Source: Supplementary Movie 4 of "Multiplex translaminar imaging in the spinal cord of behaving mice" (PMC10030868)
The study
The authors build a wearable one-photon microscope and implant small reflective glass prisms in the mouse lumbar spinal cord, so that cells at different depths (laminae) can be filmed in one view while the animal behaves.

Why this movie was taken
It is a run trial, with no tail pinch, in a GFAP-GCaMP6f mouse, whose astrocytes carry the calcium sensor GCaMP6f (shown in grey, brighter when calcium rises). Top left: behaviour video of the restrained mouse wearing the microscope on a spherical treadmill. Bottom left: simultaneous fluorescence recording, dorsal at top and ventral at bottom, about 75 µm from the vertical prism face, acquired at about 40.3 frames per second. Right: raw zoom-ins of boxes 1 to 3, numbered from dorsal to ventral. The printed clock runs from 00:00:07 to 01:14:15, most likely minutes:seconds:fraction, so about 74 s. Scale bar values are not given in the text available.

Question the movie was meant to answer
Does astrocyte calcium change when the mouse runs, and if so when and at which depths?

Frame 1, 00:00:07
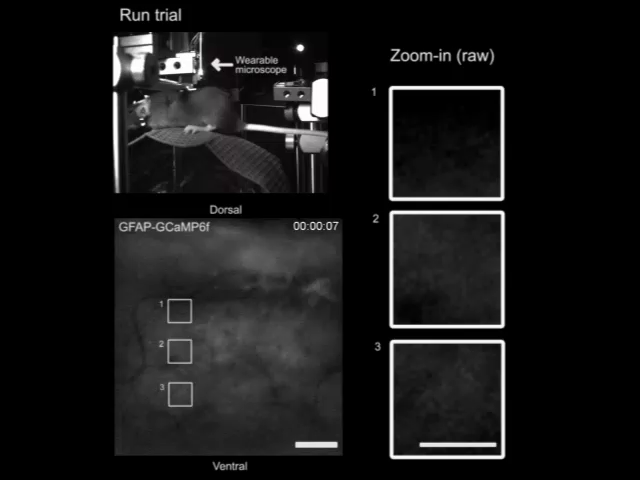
Astrocytes in the mouse lumbar spinal cord appear to hold low calcium here, across all the depths in view, although one frame cannot show whether they are fully at rest or still settling from earlier activity. Their fine processes wrap synapses and blood vessels throughout the grey matter, from superficial dorsal laminae that receive touch and pain input to deeper laminae that also handle proprioceptive and motor-related signals. Astrocytes do not fire action potentials; they signal largely by releasing calcium from internal stores. In the brain, locomotion and arousal release noradrenaline, which acts on astroglial α1A-adrenergic receptors and raises calcium, probably through Gq and IP3 [PMC7710743]. Descending locus coeruleus axons reach dorsal-horn astrocytes through the same receptor [PMC12971058]. Yet in earlier imaging of the upper dorsal horn, running alone evoked no large coordinated astrocyte events [PMC4853475]. The run trial, without a pinch, therefore tests whether movement alone recruits these cells, and whether shallow and deep astrocytes respond together.

GCaMP6f is dim in the tissue, and boxes 1 to 3 show only faint mottling with no distinct bright cell. The small depth differences in baseline probably reflect sensor expression, light scatter and overlying vessels, so they should not be read as activity. Dark, branching lines are probably blood vessels, which lack sensor and absorb light. The mouse is perched on the treadmill with a paw resting on it; one frame cannot establish whether it is moving.

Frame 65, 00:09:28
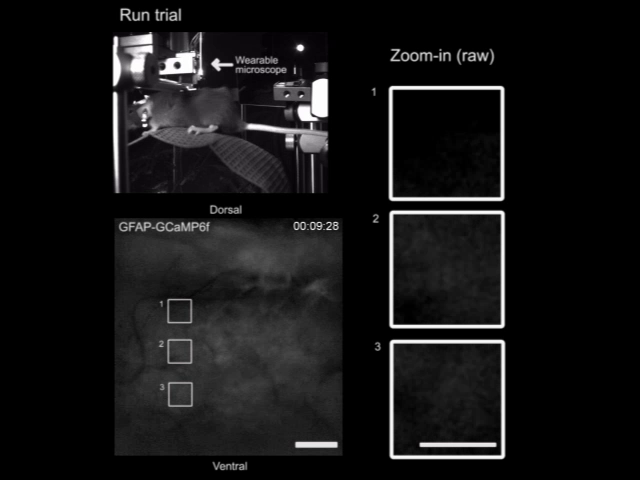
The astrocytes first settle, then begin a small, widespread calcium rise just before the mouse visibly shifts. GCaMP6f falls at all depths over the first three seconds and stays low to about 7.5 s, while the mouse sits with its hindpaw planted. From about 8 s it climbs again: box 2 roughly doubles by 8.7 s, box 3 rises less and box 1 just clears the display floor. By 9.3 s the trunk has lengthened and the paws and treadmill have shifted slightly. The paw noted earlier is therefore most likely a hindpaw.

Because most of the lost signal returns within seconds, bleaching alone cannot explain the early fall; calcium settling after earlier activity is possible.

The rise starts about a second before the visible posture change, so rising arousal, or muscle effort out of view, may come before both. The tissue also shifts briefly sideways near 8.5 s, which may exaggerate the first crest, but the signal stays raised once the vessels return to place. No single astrocyte stands out, as expected if many fine processes brighten together. In cortex, astrocyte calcium lags locomotion by several seconds [PMC10278990], so a response to the posture change itself may still be to come.

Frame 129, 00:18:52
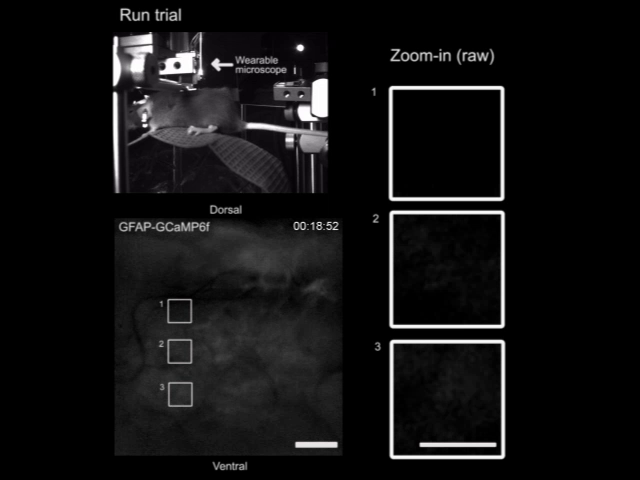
The astrocytes complete a small calcium rise around the posture change and then relax. GCaMP6f crests at all three depths near 10.2 to 10.5 s, about one second after the mouse shifts its trunk and paws near 9.3 s, then falls over about six seconds, with box 1 back below the display floor by about 13 s and box 2 nearly black by 16 to 17 s. The mouse does not run: its hindpaw stays in almost the same place, with small adjustments to about 10 s and again near 11.5 s. The posture change therefore looks like a brief repositioning rather than the start of a run.

This crest is weak and no individual astrocyte stands out, but the vessels hold position and contrast while the tissue brightens and fades, so a modest, shared calcium response to the repositioning, or to the arousal around it, is more likely than a focus change. Light absorption by blood could add to the slow fade.

Box 2 begins to recover again after about 18 s, around a small twitch of the mouse near 19 s. Whether sustained running recruits these cells more strongly is still untested.

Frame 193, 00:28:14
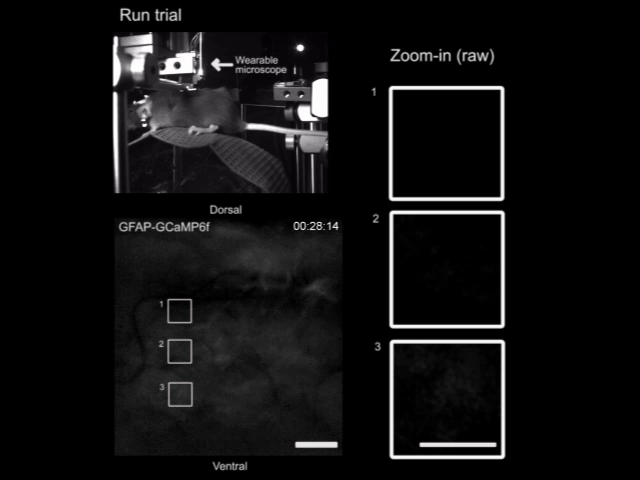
The astrocytes settle further into rest while the mouse stays almost still, with its hindpaw planted on the treadmill and no stride visible. A slight GCaMP6f crest accompanies a brief twitch near 19 s, then no cell brightens at any depth. With little movement, brainstem noradrenergic drive is probably low, leaving Gq–IP3 calcium release largely unengaged, though the movie does not measure that drive.

GCaMP6f declines slowly to its lowest level near 26 to 27.5 s: box 2 loses nearly all its mottling and box 3 weakens, with only a trace of recovery by 28 s. Box 1 stays black throughout, which means signal below the display floor, not absent calcium. The vessels keep their contrast, so this is probably not a loss of focus. A gentle fall in resting calcium after the small early rise would fit, although bleaching and blood absorption could contribute.

This is the quietest stretch so far: large spontaneous calcium events are absent here, so a strong rise during a later run would stand out.

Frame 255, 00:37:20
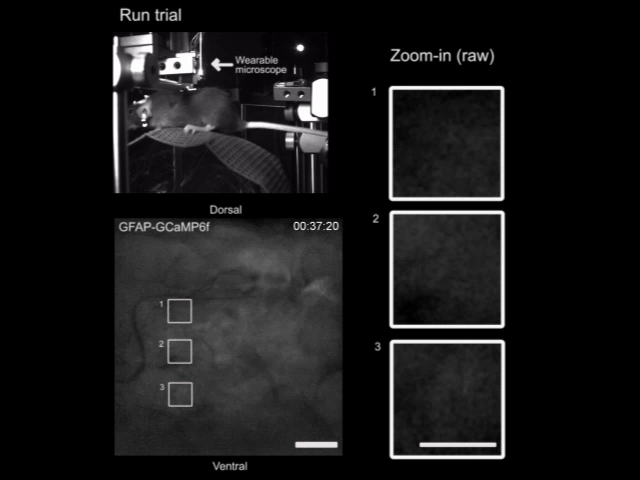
The astrocytes mount a widespread calcium rise at the end of this interval, the first change here clearly larger than the earlier baseline drift, and it follows movement. Small twitches near 29 to 30 s bring only a trace of GCaMP6f in boxes 2 and 3. From about 34 s the mouse shifts its posture and forepaw repeatedly, most strongly near 35.5 s, and rolls the treadmill slightly. GCaMP6f begins to climb by about 34.7 s, first visible in box 3 because it sits furthest above the display floor, and keeps rising at all three depths to 37.3 s. Box 1 emerges from the floor after 36 s, and box 2 catches up with box 3. The rise is diffuse, with no single cell standing out, as expected if many fine processes brighten together and one-photon imaging blurs them.

A near-synchronous onset across laminae fits a broadcast signal such as noradrenaline acting through Gq and IP3 better than a wave spreading from cell to cell. No run is evident, so modest movement, or the arousal accompanying it, may be enough to engage these cells weakly.

The main vessels hold their positions and stay as distinct as before while haze fills in around them, arguing against a large tissue shift or refocusing. The dark patch in box 2 was already there in the first frame and simply reappears as the surrounding tissue brightens.

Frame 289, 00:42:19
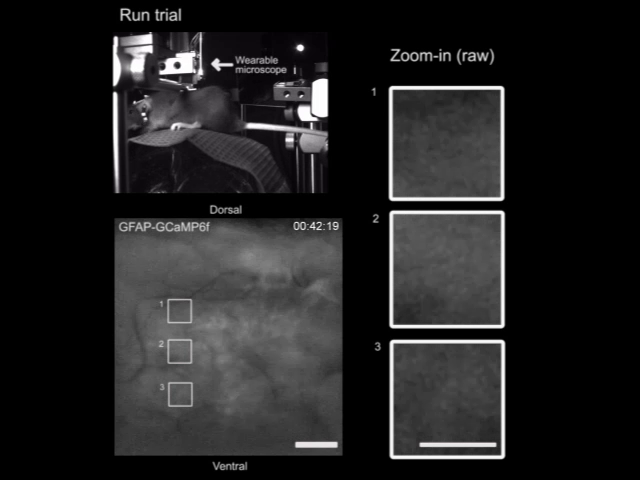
The astrocytes now mount a strong, widespread calcium rise, again following real movement. The small rise at 37.3 s crests by about 37.7 s and partly decays by 39.5 s, as a brief response to the preceding postural shifts would. At about 40 s the mouse moves its hindpaw and the treadmill together, the largest movement so far, and keeps adjusting through 42 s, though a sustained run is not yet shown. GCaMP6f turns upward within about half a second, slowly at first, then steepens after about 41.4 s and climbs strongly by 42.3 s at all three depths, most in boxes 1 and 2, with the brightest patches in the mid-depth tissue beside the boxes.

A slow start within half a second and a steep phase about two seconds after movement, with near-simultaneous recruitment across depths, fit noradrenaline acting through Gq and IP3, although local glutamate or ATP could add to it. Starting from a level not yet back at rest, the cells may also have been primed by the earlier bout. Patchy brightening probably reflects many overlapping astrocyte processes.

Vessels look fainter against the brighter tissue, so some focus change could contribute, but this brightening is far larger than earlier drift.

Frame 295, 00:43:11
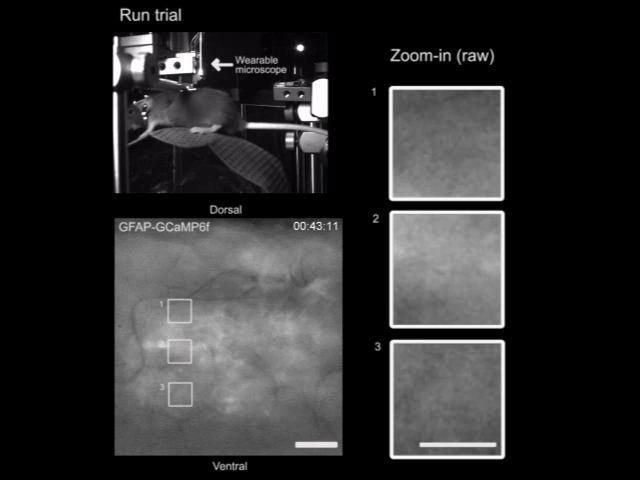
The astrocytes' calcium rise accelerates and becomes uneven across depth within about 0.9 s. GCaMP6f climbs through nearly every step, most in box 2, less in box 1 and least in box 3. A bright band emerges along the dorsal side of box 2 by about 42.9 s and intensifies, while box 1 brightens mainly toward its ventral edge. The most superficial tissue changes less. A broadcast signal such as noradrenaline could still start the response, with local differences in receptors, calcium stores or glutamate and ATP release setting its strength; the band may be clustered astrocytes or processes, but sensor expression and optics also matter.

The mouse now takes its first clear stride: from about 42.9 s the trunk lengthens, a forepaw reaches forward and the hindpaw moves back with the treadmill. The calcium rise was already under way, so this stride did not trigger it, although the earlier stepping or rising arousal could have.

Vessels now regain contrast as the tissue brightens, making defocus, which I raised last time, a less likely explanation.

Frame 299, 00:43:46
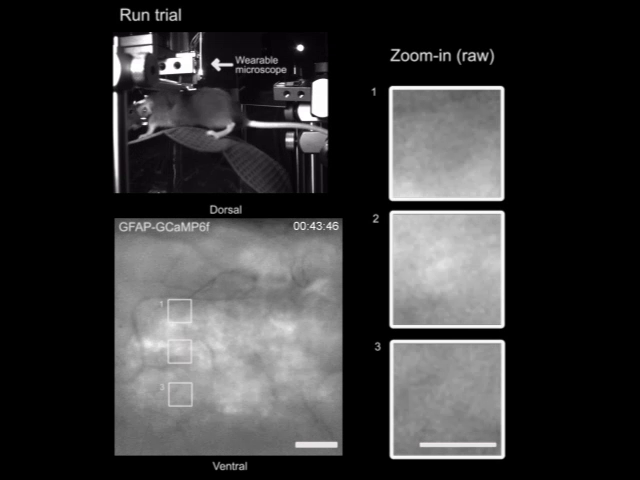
Astrocyte calcium keeps climbing over this roughly 0.6 s, and the deeper tissue now joins more strongly. GCaMP6f rises in all three boxes: box 1 brightens most toward its ventral edge, box 2 gains a bright centre from about 43.3 s, and box 3, the weakest responder so far, brightens clearly by about 43.4 s. The mid-depth patches also strengthen and begin to merge, while the most superficial tissue brightens too, but less. Such steep growth would fit IP3 receptors amplifying their own calcium release, with many cells and processes crossing threshold at slightly different times. Box 3 runs only about 0.2 s behind the shallower boxes, which could reflect slightly weaker or later drive, or simply lower sensor signal; the patches brighten largely in place, with no clear travelling wave.

The mouse continues its stride, the hindpaw pushing back as the treadmill moves and the forepaw coming down. Some vessels change sharpness, so movement may reshape fine detail such as box 2's centre, but probably not the broad rise.

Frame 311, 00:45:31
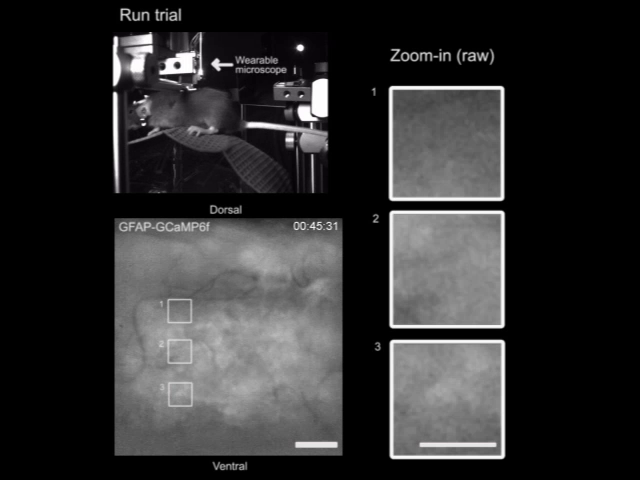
The astrocytes pass their calcium peak at every depth within about 0.3 s and begin clearing it, the shallower cells furthest ahead. GCaMP6f peaks near 44.1 s in box 1, 44.1 to 44.2 s in box 2 and about 44.4 s in box 3. Box 1 then falls furthest, losing more than a third of its brightness by 45.5 s, and box 2 follows, while box 3 falls least. The bright mid-depth patches fade too, the most ventral one slightly later. As box 3 dims, a small centre stands out from it by 45.5 s, perhaps a deeper astrocyte or cluster of processes that is simply emptying more slowly than its surroundings. Slower clearance or slightly later drive could explain box 3's slower decline.

Decay probably reflects IP3 receptor inactivation and SERCA pumping calcium back into the endoplasmic reticulum. The mouse swings its hindpaw forward near 44.1 to 44.2 s, lands it by 44.4 s and is hunched with paws planted by about 44.9 s. The peak therefore falls as the stride ends, so a self-limiting transient and withdrawal of the drive cannot be told apart here. Main vessels hold position, so movement is unlikely to explain it all.

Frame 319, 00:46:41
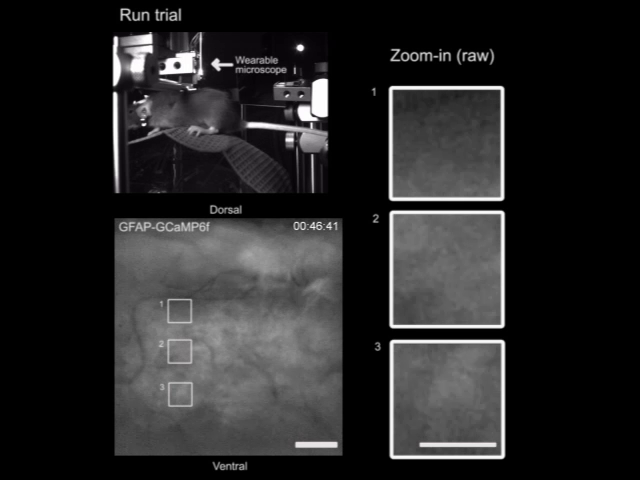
The astrocytes keep clearing calcium across all depths, the deeper cells at a pace similar to the others. GCaMP6f fades in all three boxes almost step by step over about 1.2 s, box 1 ending lowest and dorsal edge first, yet all three stay above their resting level. GCaMP6f itself unbinds calcium within some hundreds of milliseconds, so a decline lasting over two seconds probably reflects mostly cellular clearance.

Box 3 keeps an oblique patch that stands out most sharply to about 46.1 s, then dims and blurs by 46.7 s. The patch does not brighten: it fades throughout, only more slowly than the tissue around it, so it gives no sign of a late release. It could be a deep astrocyte soma or process cluster with more sensor or slower clearance, or a structure unmasked as haze from fine processes lifts. Its shape shifts between moments, so slight tissue motion or refocusing may contribute.

The mouse stays planted throughout, and the patch most likely belongs to the response already under way.

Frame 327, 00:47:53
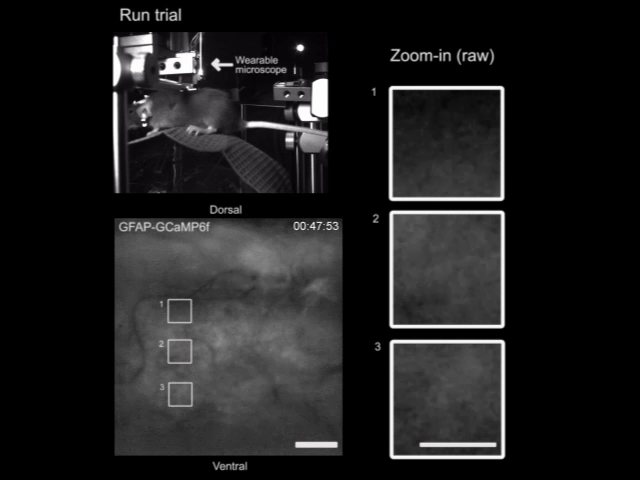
Astrocyte calcium keeps falling toward rest at every depth over these 1.2 s. In box 3 the oblique GCaMP6f patch loses most of its outline by about 47.3 s, fading along with the surrounding tissue. Boxes 2 and 3 now decline together at nearly equal brightness, so the deep astrocytes do not stay raised for long and their slower early fall was a matter of tenths of a second. Box 1 remains furthest along, nearly black at its dorsal edge, while the mid-depth tissue still glows faintly, so recovery is incomplete. The fall slows after about 47.2 s, as expected if SERCA and plasma-membrane pumps slow as calcium drops.

The mouse stays planted until a small body shift near 47.7 s. No second rise has followed its stride about 3 s after it ended, so that stride probably contributed to this one transient at most. Partly emptied stores or inactivated IP3 receptors could also make the astrocytes briefly refractory; in cortex, a second run within 30 s evokes only about a third of the first astrocyte response [PMC10278990].

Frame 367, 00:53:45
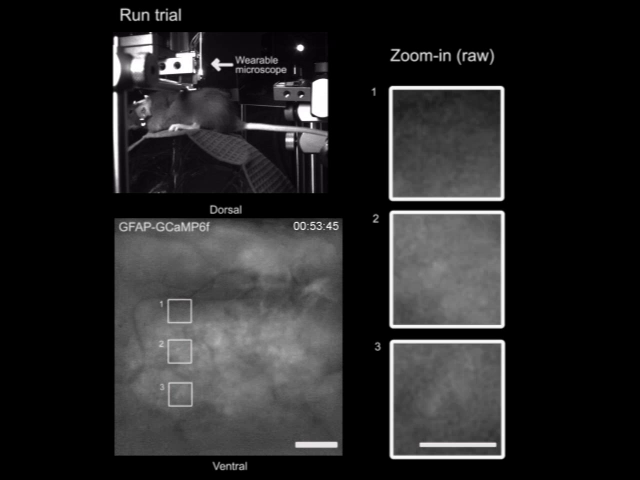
The astrocytes stop short of rest, then begin a second widespread calcium rise after renewed stepping. GCaMP6f dims at all three depths to about 48.5 s and then holds a plateau to 51.7 s that stays clearly above the quiet level seen before the first large response, so some calcium handling is still unfinished or a weak drive persists. The mouse shifts slightly from 47.8 to 49.2 s with little effect. It then moves its hindpaw and the treadmill near 50.4 s and takes a full stride near 52.2 s. GCaMP6f recovers in boxes 1 and 2 from about 52 s and climbs clearly everywhere by 53.8 s, most in box 2, roughly two to three seconds after the 50.4 s movement.

That order repeats the earlier responses, which strengthens the link to movement or the arousal accompanying it. A broadcast signal such as noradrenaline acting through Gq and IP3 remains the leading guess. A second rise eight to nine seconds after the first peak means any refractoriness has at least partly lifted by then, probably as stores refill. Box 3 starts slightly later but reaches half its rise together with the others. Its oblique patch reappears in the same place, so it is more likely a real tissue structure than a motion artefact.

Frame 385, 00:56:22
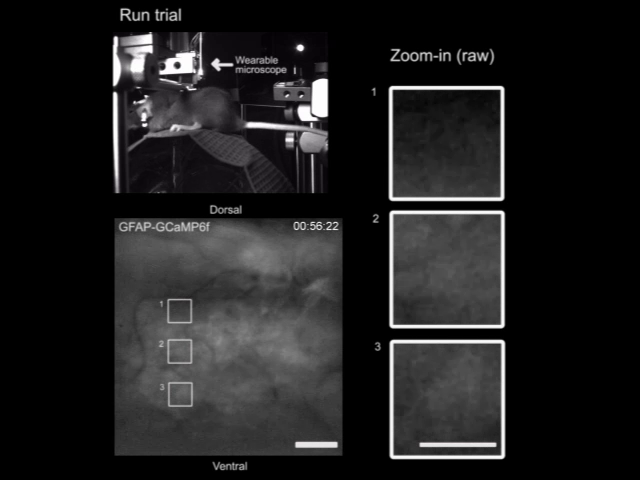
The astrocytes' second large calcium transient peaks and turns into recovery within about 2.6 s, this time almost together at all depths. GCaMP6f crests near 54.3 to 54.5 s in boxes 1, 2 and 3 alike, then falls at almost every step; box 1 darkens most, dorsal edge first, and box 3 fades only slightly later. The mid-depth tissue dims too, but still glows faintly. The rise above its starting level is only about a third as large as the first one in each box. Fewer steps could explain that, but so could stores and IP3 receptors that have not fully recovered: in cortex, the second of two closely spaced runs evokes about a third of the first astrocyte response [PMC10278990].

The mouse stays planted, so the fall needs no change in behaviour. This again fits a brief drive followed by IP3 receptor inactivation and calcium pumping. The near-simultaneous peak means that box 3's earlier lag is not a fixed depth difference.

Box 3's oblique patch stays visible through the fall, at the same site as during the first recovery, which suggests a fixed, sensor-rich structure such as a soma or process cluster, although overlapping processes remain possible.

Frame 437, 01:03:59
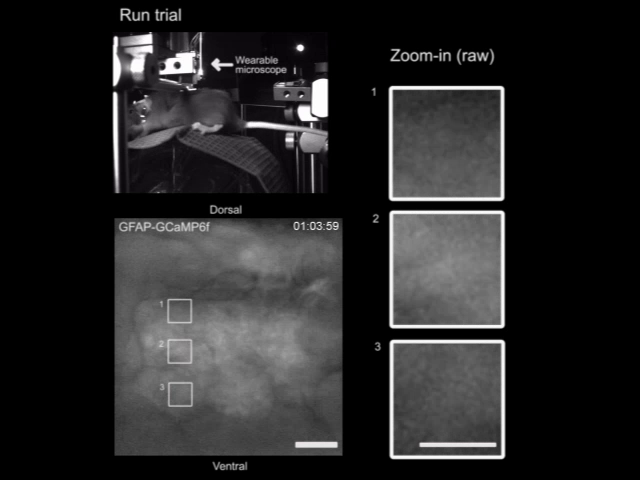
The astrocytes finish recovering from the second large transient, then launch a third, and this time it follows the most sustained stepping so far. GCaMP6f falls at all three depths to about 58 s, again levelling off above the quiet early level, and stays low through small shifts of the mouse up to 60 s. From about 61 s the mouse steps: its forepaw reaches, its hindpaw swings by 61.8 s, and the treadmill keeps turning through 64 s. Boxes 1 and 2 recover a little by 62.7 s, then all three climb steeply by 64 s, with box 2 brightest and box 3 rising least.

Another movement-then-calcium sequence, delayed by roughly one to two seconds, makes coincidence less likely. It still cannot separate locomotion from arousal, or noradrenaline from local glutamate and ATP.

Box 3 has barely risen at 62.7 s, when the shallower boxes have begun to rise, consistent with later or weaker recruitment this time. A broad patch beside it brightens strongly, however, so responsiveness does not simply decline with depth. The vessel beside the boxes blurs briefly near 62.7 s during a step, so tissue motion may contribute modestly there.

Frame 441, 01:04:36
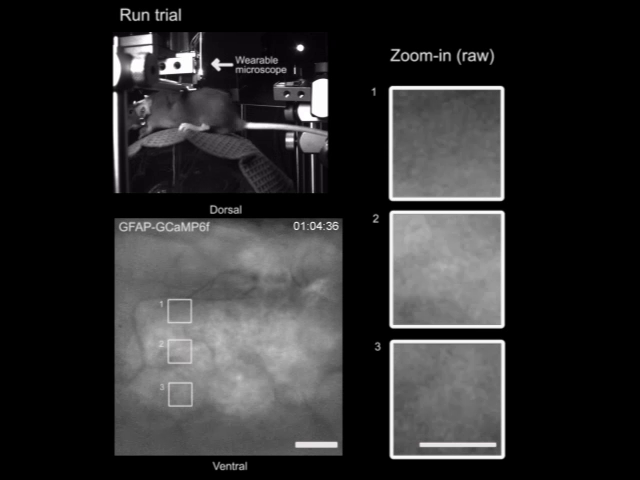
The astrocytes' third calcium transient keeps growing over about 0.6 s, without visibly following the phases of the step beneath it. GCaMP6f climbs in all three boxes while the hindpaw pushes off, swings forward by about 64.3 s and lands by 64.4 s, then stays planted to the end. This suggests the cells integrate drive over seconds, as expected for Gq-linked IP3 signalling, rather than copying the lumbar motor rhythm; one stride is thin evidence.

Box 2 remains brightest and box 1 rises most toward its ventral edge. Box 3, weakest at first, brightens more clearly by 64.4 to 64.6 s. The deep patch beside it gains a bright centre over the same period, perhaps a soma or clustered processes, supporting uneven recruitment within a depth. The most superficial tissue brightens only modestly.

Vessels beside the boxes sharpen once the paw lands, so stride-related tissue motion probably caused some earlier blur and may affect fine detail, but the broad rise continues through both conditions.

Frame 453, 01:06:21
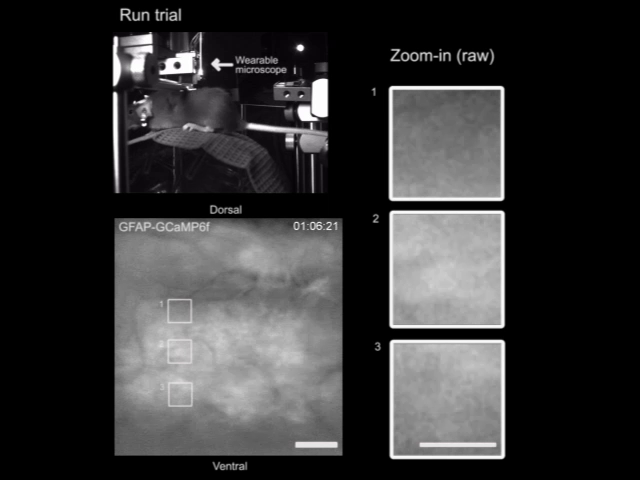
The astrocytes in the shallower tissue pause in their third large calcium transient, while some deeper ones are still being recruited. GCaMP6f in box 1 levels off by about 65.2 s and dips slightly before recovering by 66.3 s. Box 2 fills in toward its ventral edge and then nearly holds, but box 3 climbs almost throughout and ends brighter than box 1. Box 3 trailed slightly in the first transient and not in the second, so this clearer lag points to drive or IP3-dependent store release that varies from event to event rather than a constant delay with depth. The deep patch beside it is already brightest around 65.2 to 66 s, then softens, so timing also varies between neighbours at similar depth.

The mouse makes another quick stride near 65.2 s, with its forepaw reaching and treadmill turning, and its hindpaw is planted by 65.5 s. No abrupt calcium step follows, again fitting slow integration; any delayed contribution could be helping to sustain the signal. Vessels beside the boxes blur by the end, so focus may soften the patch and box 2's brief bright spot, but does not readily explain box 3's steady rise.

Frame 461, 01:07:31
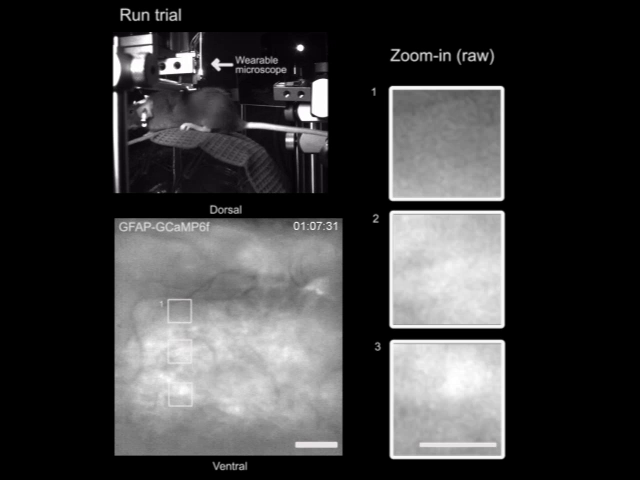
The astrocytes surge again at every depth, most strongly in the deep box 3, starting about one second after the quick stride near 65.2 s. GCaMP6f in box 3 first brightens in two separate spots by about 66.8 s. One of them then grows into a compact, very bright patch by 67.4 s and holds. It lies where the oblique patch stood out during the earlier recoveries, so the same structure, perhaps a deep astrocyte soma or cluster of processes, probably crosses the threshold for regenerative IP3-receptor calcium release here. The stride, or the arousal around it, may have added to drive already building.

Box 2 climbs further, and box 1 and the most superficial tissue also rise, though less. Renewed drive thus acts broadly but with uneven strength, perhaps because receptors and stores differ between cells.

The mouse's hindpaw stays planted after a small posture shift near 66.3 s, so no new stride triggers the surge. Vessels and a bright structure near them sharpen, so refocusing probably exaggerates the compact patch, but box 3's ventral half brightens too, which focus alone explains less easily.

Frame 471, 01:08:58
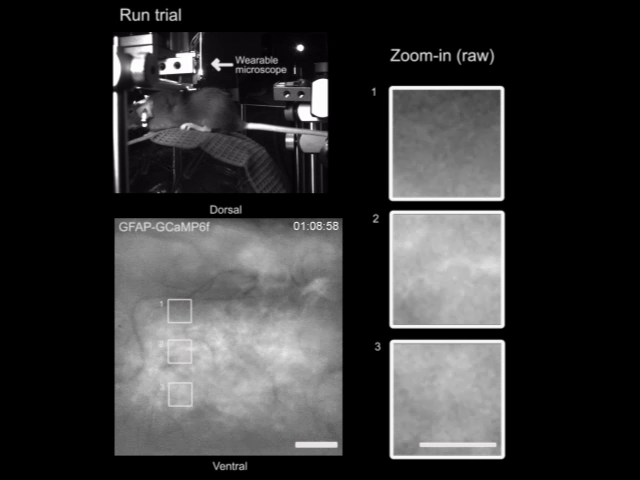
The astrocytes now leave the peak of their third calcium transient at every depth, and the deep surge proves brief. In box 3 the compact GCaMP6f patch and a second spot near its dorsal edge stay bright to about 67.8 s, weaken by 68 s and largely merge into the background by 68.5 s. A fall this fast is within GCaMP6f's reach and would fit IP3-receptor release shutting off while SERCA keeps pumping.

Box 2 holds until about 68 s and then fades, leaving a faint streak that may be a process or small cluster. Box 1 darkens further from its dorsal edge. Box 3 drops more than box 2, so slow calcium clearance is not a fixed property of the deeper cells; their lag looks more like late activation.

The mouse stays planted, so, as before, recovery needs no new movement. The bright structure near the vessels softens, and refocusing may hasten the patch's disappearance, but vessels beside the boxes stay visible while the whole of box 3 dims. The mid-depth tissue still glows, so recovery is incomplete.

